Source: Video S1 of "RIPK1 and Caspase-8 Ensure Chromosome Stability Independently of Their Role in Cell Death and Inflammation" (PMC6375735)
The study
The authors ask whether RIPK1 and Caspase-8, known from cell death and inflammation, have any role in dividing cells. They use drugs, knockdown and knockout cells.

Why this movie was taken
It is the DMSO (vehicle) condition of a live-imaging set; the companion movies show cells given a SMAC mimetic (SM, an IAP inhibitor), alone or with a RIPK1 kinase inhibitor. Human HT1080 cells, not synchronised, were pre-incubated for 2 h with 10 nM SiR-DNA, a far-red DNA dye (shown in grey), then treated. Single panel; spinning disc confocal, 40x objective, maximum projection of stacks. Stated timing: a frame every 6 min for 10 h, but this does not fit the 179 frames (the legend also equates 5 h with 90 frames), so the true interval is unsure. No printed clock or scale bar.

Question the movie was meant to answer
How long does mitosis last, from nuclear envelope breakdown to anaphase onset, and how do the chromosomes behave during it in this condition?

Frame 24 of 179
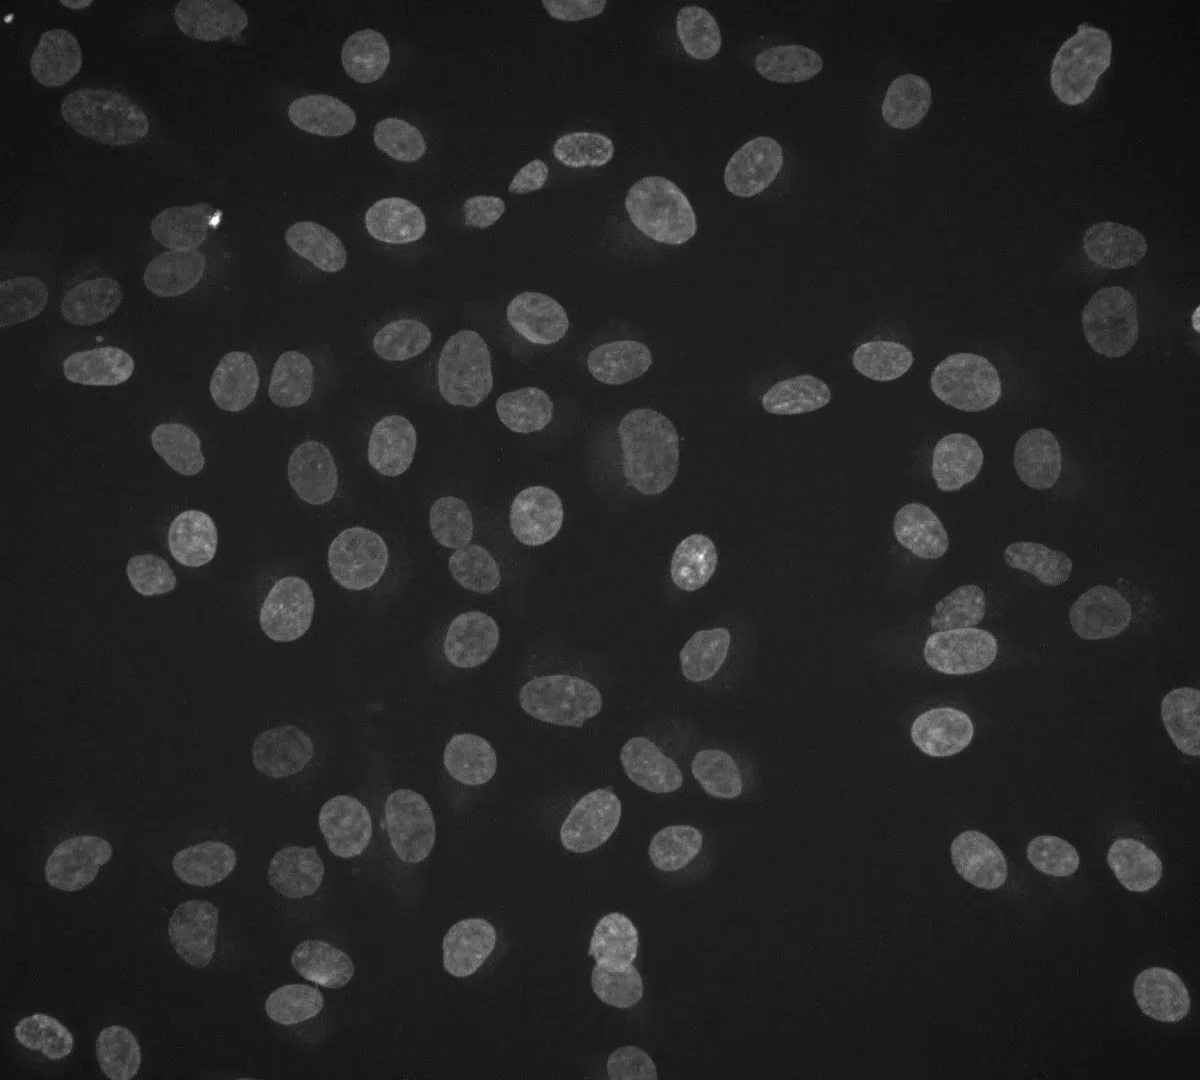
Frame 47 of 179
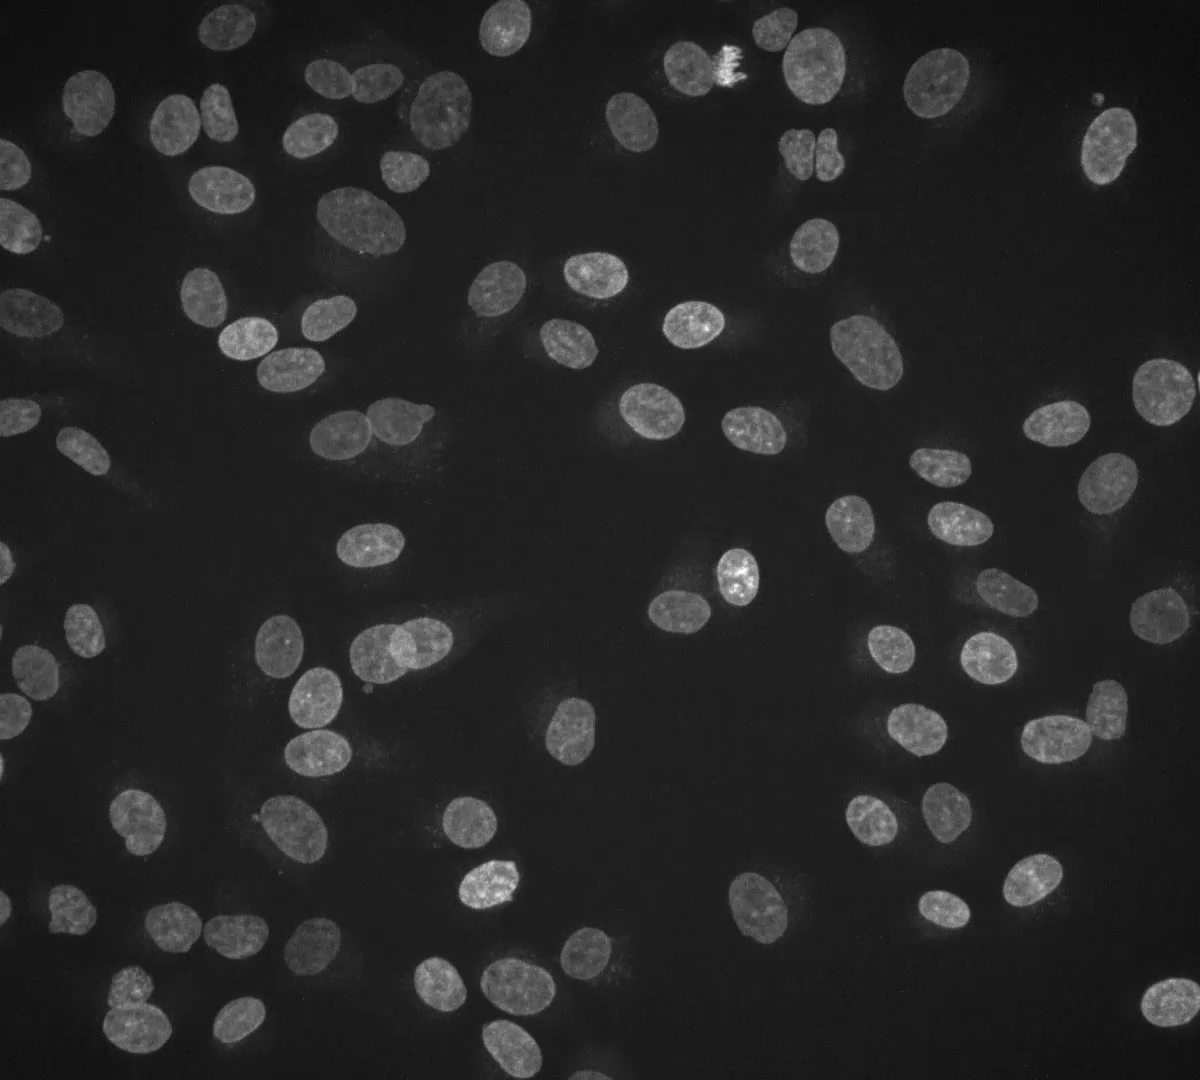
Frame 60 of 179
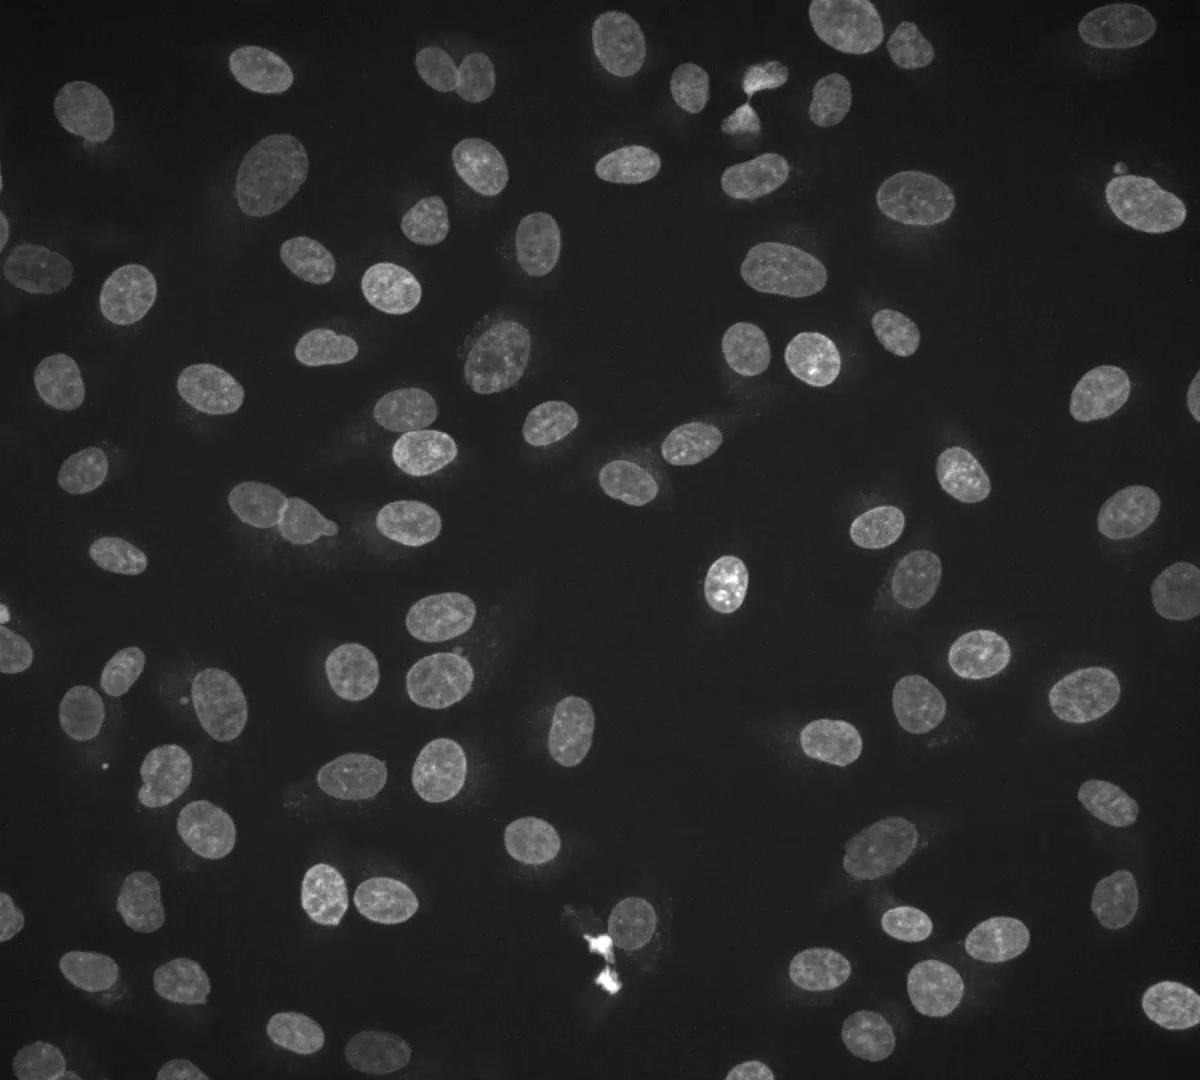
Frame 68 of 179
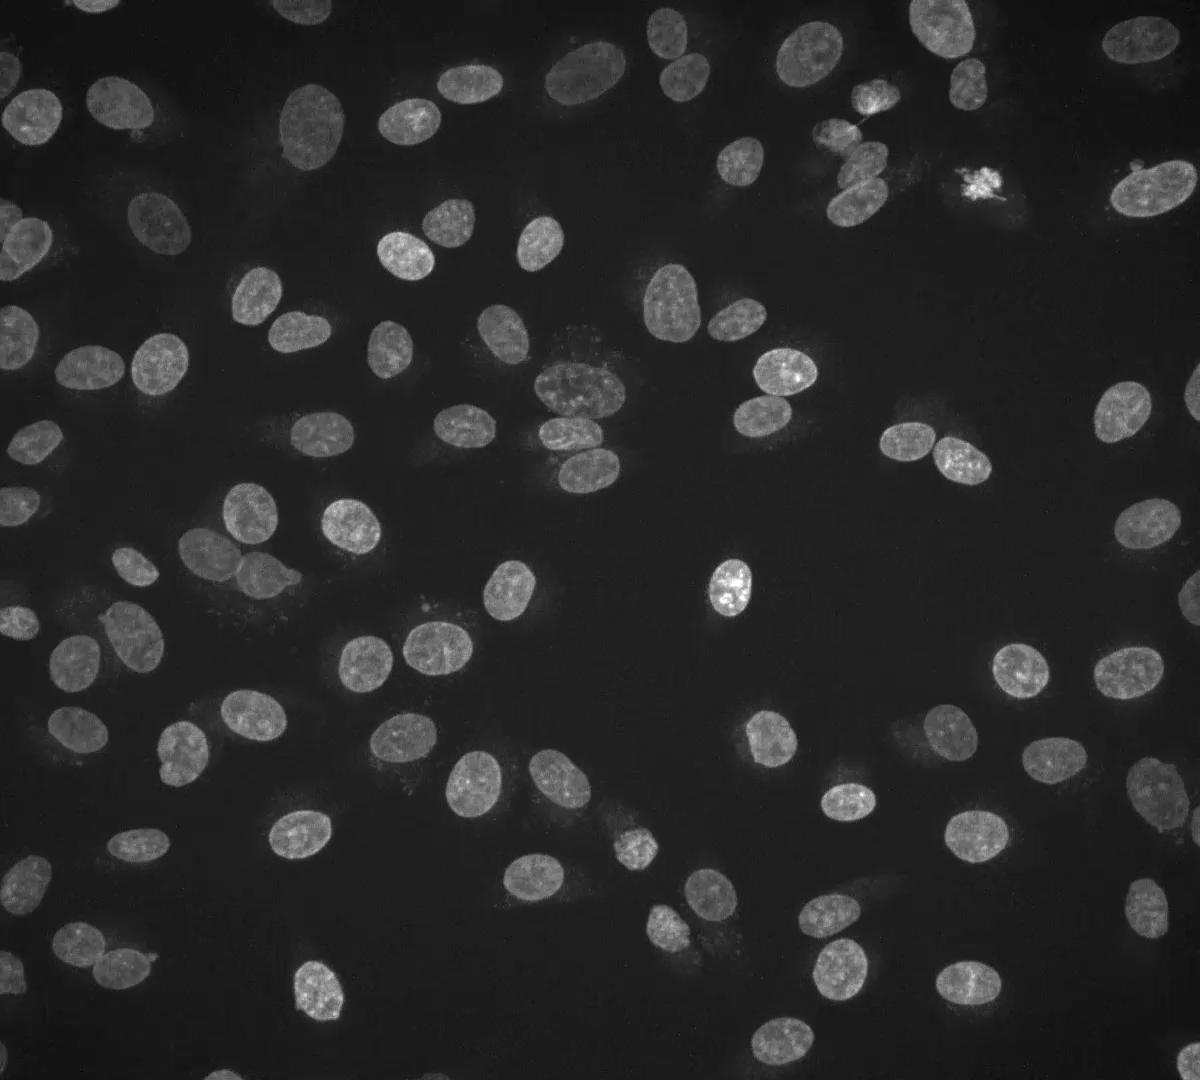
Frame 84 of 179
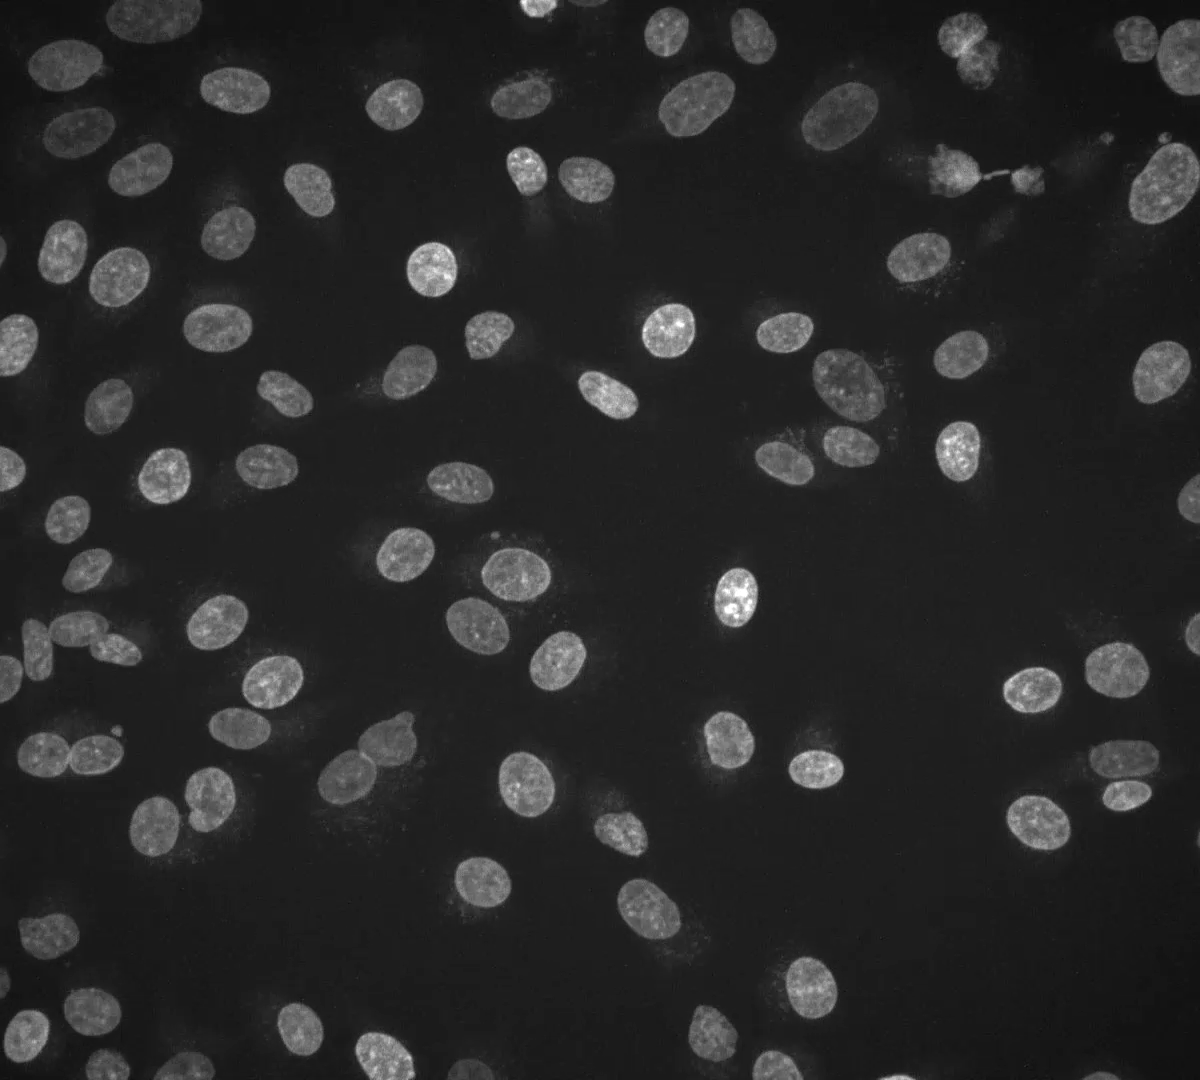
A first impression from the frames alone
A stationary bright cell starts to move and elongates when a neighbour touches it. From about 26 to 94 this nucleus shifts by less than about one nuclear length, while nearby nuclei travel several. A migrating neighbour reaches it at 94-97. The nucleus then narrows, grows a faint cytoplasmic extension and is displaced by several nuclear widths by 107, and it keeps moving among other cells afterwards. The notes follow its shape but not this abrupt change in motility. Contact could trigger polarisation, or the neighbour could simply drag a weakly attached cell.

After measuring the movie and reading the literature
A parked cancer cell departs as neighbour passes
In the vehicle movie one unusually still cell narrows and moves off within a few frames of a neighbour brushing past, but an earlier neighbour left the same cell unmoved, and we could not show that contact is what sets slow cells moving.

What cannot be settled comes first: this movie labels only DNA, so when cell bodies touched, and whether contact caused movement, is untested. What is seen is one event in one cell.

In the DMSO movie of HT1080 cells one bright nucleus near the centre behaves as if parked. Of 97 long tracks it has the smallest excursion, 23 px over frames 31-90 against a median of 137 px. Then it leaves. Steps of 1-4 px per frame rise to 5-8 px at frames 93-95 and 20-30 px at 102-103, as a neighbour's nucleus comes within 108 px (frame 93), 76 px (94) and 51 px (96). The nucleus narrows, aspect 1.4 to about 2, and trails a tail. Two corrections: movement begins before the nuclei touch, initially away from the newcomer, and after frame 109 the cell drifts partly back.

Evidence on cause is mixed. Against contact: another cell lay beside it around frames 40-55 and it only swivelled, so 1 of 2 scored approaches was followed by departure. Faint signal at both ends of the nucleus, on the later tail axis, appears by eye beforehand, too dim to measure. Neighbour-driven approaches to slow cells are followed by departures >50 px in 5/12 against 18/63 unapproached cases in DMSO, 2/6 against 5/14 in SM and 4/14 against 18/93 in SM/RIPK1i; none significant, pooled 11/32 against 41/170, p=0.27. For contact: the timing is tight, and counting all approaches, including self-driven ones, gives 23/60 against 41/170, p=0.044 (Mann-Whitney p=0.011). My 85 px contact rule is crude, and the target itself began shifting at 108 px, so some 'non-contact' departures may be misclassified. A far stronger first result (p=0.0016) came from a biased control and was dropped.

Pure dragging is not the whole story: at 101-103 the target goes up while its neighbour goes right and the gap widens from 52 to 76 px, though a third cell is close by.

My preferred reading, about 55%, is ordinary stop-and-go migration, possibly nudged by the passing cell. Contact stimulation remains possible (about 25%) and would be a known kind of event, described for myotubes and, as cited there, neural crest cells. HT1080 homotypic collisions are reported to lack repulsion.

The source paper uses these movies for mitosis only, within the first 90 frames (Figures 5 and S5), so this event is not reported there. Interest is low.

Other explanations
1. Contact mobilises a parked cell (contact stimulation), about 25%. For: tight timing; narrowing and tail; travel after nuclei separate; nominal excess when all approaches are pooled (23/60 vs 41/170, p=0.044). Against: no departure at frames 40-55; no significant excess for neighbour-driven approaches (11/32 vs 41/170); movement direction agrees only weakly with the neighbour's (mean cosine 0.29, -0.07, 0.18 in the three movies); possible bipolar halo beforehand.
2. Passive push and drag, about 17%. For: first steps away from the incoming nucleus (93-96); nuclei overlapped at 97-101. Against drag alone: between 101 and 103 the target goes up (785,605 to 812,551) while the neighbour goes right (834,587 to 882,582), separation 52 to 76 px (the frame-101 centroid is imprecise). A third cell near (887,535) could be pulling.
3. Artefact, under 3%: no stage jump, other nuclei in the crop do not shift with it. Merged masks spoil positions at 97-101 and 104-106, but displacement is plain by eye.
4. Heavy dye load or stress explains the parking (not the departure): brightness correlates only weakly with speed, rho -0.20, p=0.009, 174 tracks.

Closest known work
Nearest opened: PMC7862658 (passages). Drosophila myotubes migrate in a contact-dependent way; it cites Thomas and Yamada 1992, 'Contact stimulation of cell migration': neural crest cells that barely move when isolated are stimulated up to 200-fold by contact with migrating cells. Same: still cell moving after meeting a migrating one. Differs: other cell types, tested there, a single uncontrolled event here. The 1992 paper was not opened.
PMC6589087 (opened in passages): HT1080 homotypic collisions bring no repulsion; cells carry on towards the partner. Same line; differs: migrating, not parked, cells.
PMC4361886 (listing only): model in which inelastic collisions of deformable cells give collective migration.
PMC5962532 (opened in passages): SiR-Hoechst causes DNA damage responses and G2 arrest below 1 uM; no motility result in the passages read.
Left as new: only that one parked HT1080 cell left as a neighbour passed.

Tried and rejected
A first contact-triggered analysis looked strongly positive (8/20 vs 1/30 in Video S1, Fisher p=0.0016; SM/RIPK1i 10/30 vs 8/57, p=0.051). Rejected: its control required no neighbour during the FOLLOWING 8 frames, and a cell that moves meets neighbours, so movers were removed. Without that condition the Video S1 baseline became 18/63, against 9/20 for all approaches (p=0.18). An earlier version required intact tracks through contact and missed the target, so it was discarded. The largest contact event in Video S1 (frame 90, 97 px) looks by eye like a doubtful, possibly re-linked track rather than a clear mobilisation; tracking errors affect both groups. Sector halo measurement was uninformative (1-grey-level steps). Positions after frame 118 not used. Non-contact cases lost in tracking (8/71, 1/15, 5/98) against contact (1/21, 0/11, 0/29) leave a small bias.

